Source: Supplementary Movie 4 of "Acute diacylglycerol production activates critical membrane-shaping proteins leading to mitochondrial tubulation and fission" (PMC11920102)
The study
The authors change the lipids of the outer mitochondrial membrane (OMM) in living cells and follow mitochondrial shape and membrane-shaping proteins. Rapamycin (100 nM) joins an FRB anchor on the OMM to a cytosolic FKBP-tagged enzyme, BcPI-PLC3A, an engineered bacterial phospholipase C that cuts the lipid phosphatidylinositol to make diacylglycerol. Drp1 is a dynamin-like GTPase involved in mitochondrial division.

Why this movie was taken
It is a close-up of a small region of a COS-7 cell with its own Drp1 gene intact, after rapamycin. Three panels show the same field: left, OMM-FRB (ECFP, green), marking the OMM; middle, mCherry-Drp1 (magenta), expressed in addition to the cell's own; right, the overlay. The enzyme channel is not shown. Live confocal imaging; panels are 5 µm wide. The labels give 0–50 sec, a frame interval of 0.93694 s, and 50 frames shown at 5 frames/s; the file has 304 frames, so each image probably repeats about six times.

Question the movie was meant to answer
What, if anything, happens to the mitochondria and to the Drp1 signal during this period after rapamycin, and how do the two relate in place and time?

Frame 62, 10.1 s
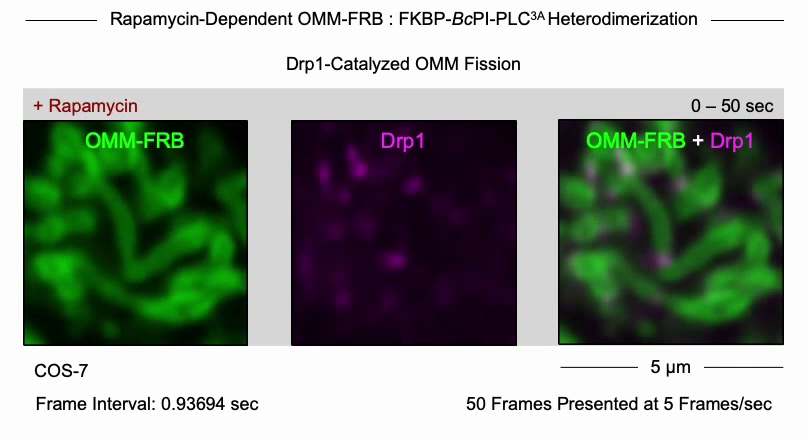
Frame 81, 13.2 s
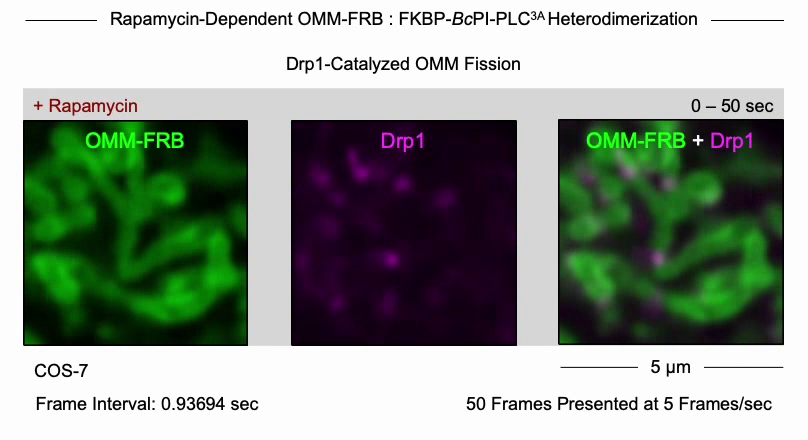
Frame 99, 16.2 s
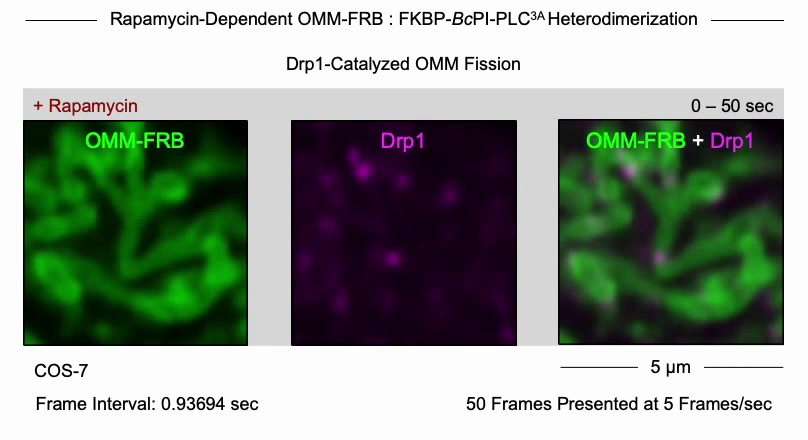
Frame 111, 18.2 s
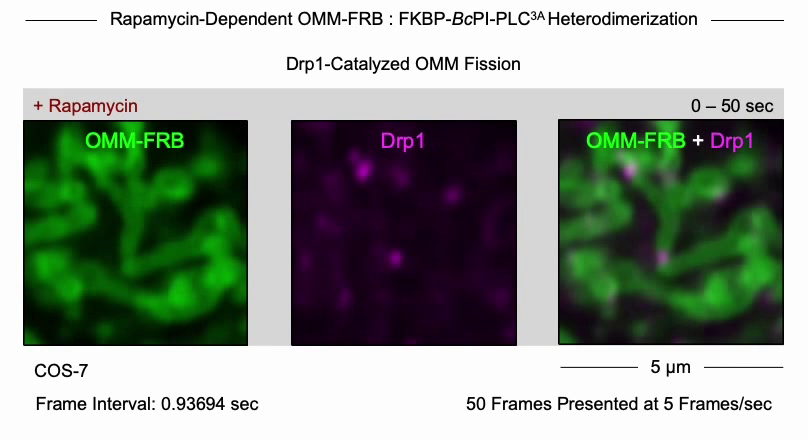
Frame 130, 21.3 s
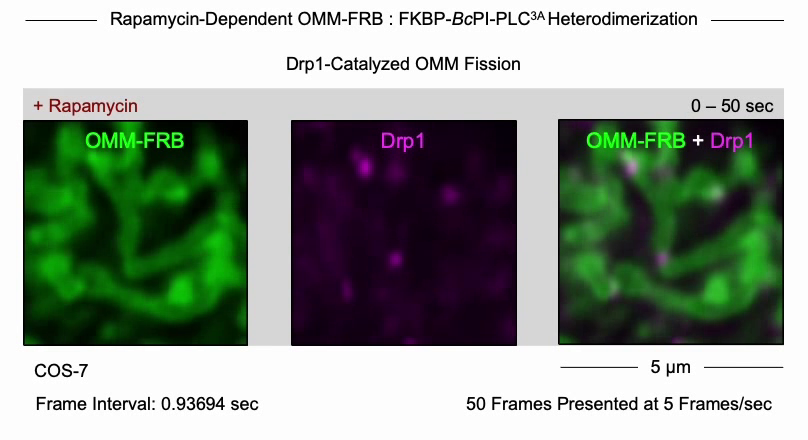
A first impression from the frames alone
Compact Drp1 holds the corner for almost 20 s, mostly leaves, and the tubule then separates about 0.4 µm away. Seen: a compact Drp1 punctum sits on the bend from about 10 s and is reduced to a faint remnant by 28-29 s. OMM-FRB stays continuous through that corner. The gap opens on the slender side by 31.4 s, where only a faint Drp1 remnant lies, and the corner itself stays with the thicker tubule. Known: Drp1 oligomers constrict the OMM, most puncta never divide a mitochondrion, and oligomers can move along the membrane before dividing it. Inference: the long-lived assembly may have prepared or weakened the neck, then moved or rearranged so that few molecules, or tension, finished the cut. The usual picture has the brightest Drp1 at the cut, so the timing and the offset are both worth a second look. This is one event, near the resolution limit.

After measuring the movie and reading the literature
Drp1 spot fades seconds before mitochondrion parts
In the two readable separations found in one cell, a bright spot of the division protein Drp1 lost most of its signal a few seconds before the mitochondrial tube visibly came apart; in only one of the two did a faint leftover signal appear to reach the gap.

First, what could not be tested: there is no second cell, no inactive-enzyme or untreated control with a visible Drp1 channel among the movies opened, and no depth information. Movies 1, 2 and 4 are one recording. The cause of what follows is therefore open.

A mitochondrial tubule bends sharply, and a compact Drp1 spot sits beside the bend before the slender arm separates from the thicker one. I reduced the file to its 50 true images and measured both channels along the slender arm. The spot holds its place from about 6 to 24 s, then falls from 84 to 20 units between 23.4 and 27.2 s. The neck membrane is still at 81-84 units as Drp1 passes half its value, and falls below half only at about 29 s, a lead of about 3 s.

The same order appears at a second fork in Movie 1: Drp1 halves at image 25 and the membrane parts at images 31-33. That makes 2 of 2 readable events, but both were chosen because a bright spot vanished. Three other tracked spots gave loss calls without a clear gap, so loss does not predict division. Timing in Movie 1 is good only to about 3 s, and the second fork was already narrow while Drp1 was bright.

The 0.4 µm offset holds for the bright spot's resting place. A faint signal then appears to move up the arm and meet the gap, also in the overlay panel. I do not rely on it: it is no brighter than ordinary local peaks, it jumps once, Movie 1's copy of the event does not show it at the gap, and at the second fork the residue lies about 0.8 µm from the gap, on the other side. Thus a remnant at the cut is 1 of 2.

Some of the dimming may be shared. Another spot dips at the same time, recovers and later fades, and the paper describes general Drp1 loss.

The paper's Fig. 3b pictures this event, with the spot gone at 30 s and the gap marked later; Supplementary Fig. 3 notes the loss of the brightest spots. In the passages read, the text says puncta brighten, then disassemble upon fission, without a lag or offset. Earlier work reports moving puncta and one-sided residue, while a later study finds Drp1 accumulating until fission.

What is left as new is small: in two events of one cell, most Drp1 signal is gone seconds before the visible gap. Whether an unresolved break already existed, or unlabelled Drp1 finished the cut, this recording cannot tell.

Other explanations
These overlap and do not sum to one.
1) The remnant is unrelated background, and tension, EndoB1 or unlabelled endogenous Drp1 finished the cut. For: ordinary brightness; absent in Movie 1's copy and in the second event. Against: one-way track in two panels. About 40%.
2) The membrane broke or thinned below resolution near the time Drp1 fell, and the gap became visible only with retraction. For: the second event's neck was already thin. Against: main-event neck reads 81-84 in images 27-28. About 25%.
3) General DAG-driven Drp1 loss, coincident with division. For: the top spot fades too, and spots are lost without a clear gap. Against: the top spot recovered at image 30 while the corner spot did not. About 35%.
4) Focus change. For: single plane and a shared dip at image 27. Against: corner and upper tubule keep their OMM brightness in images 28-31. About 15%.
5) Channel or display lag: both panels change on the same frames; under 5%. Acquisition-time offset between channels was not measurable.
6) Bleaching alone: under 5%; the top spot recovers.

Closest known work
Nearest: PMC4755738 (opened in passages): Drp1 puncta move along mitochondria at about 47 nm/s, stop and join in fission; not all oligomers engage in fission; residue may stay on one new end. Differs: there Drp1 remains for a significant time after fission. Left as new: only the order and lag, most signal lost before the visible gap after DAG production, in 2 events of one cell.
PMC11920102 (source, opened): same event pictured; disassembly with fission stated.
PMC13364638 (opened in passages): DRP1 stalls and accumulates until fission, then splits roughly in half onto both tips. Differs from the early loss here.
PMC7479153 (opened in passages): GFP-tagged Drp1 resists disassembly; a warning that tags alter this behaviour.
PMC6286342 (abstract only): Drp1 alone constricts and severs tubes.

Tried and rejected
A brightness null first included panel borders and labels and was discarded; corrected in a check. Patch registration gave near-zero shifts and was uninformative. In Movie 1, 14 seeds: 7 were panel-edge artefacts; 7 were tracked spots, of which six were displayed; two gave a clear spot and a readable gap (the main event, as positive control, and one more), three showed loss calls without a clear gap, one lay off the membrane, and the seventh was not displayed. Scale: the 5-µm panel spans about 73 px in Movie 2 against a 5-µm bar of about 63 px, so Movie 4 distances may be about 15% larger.

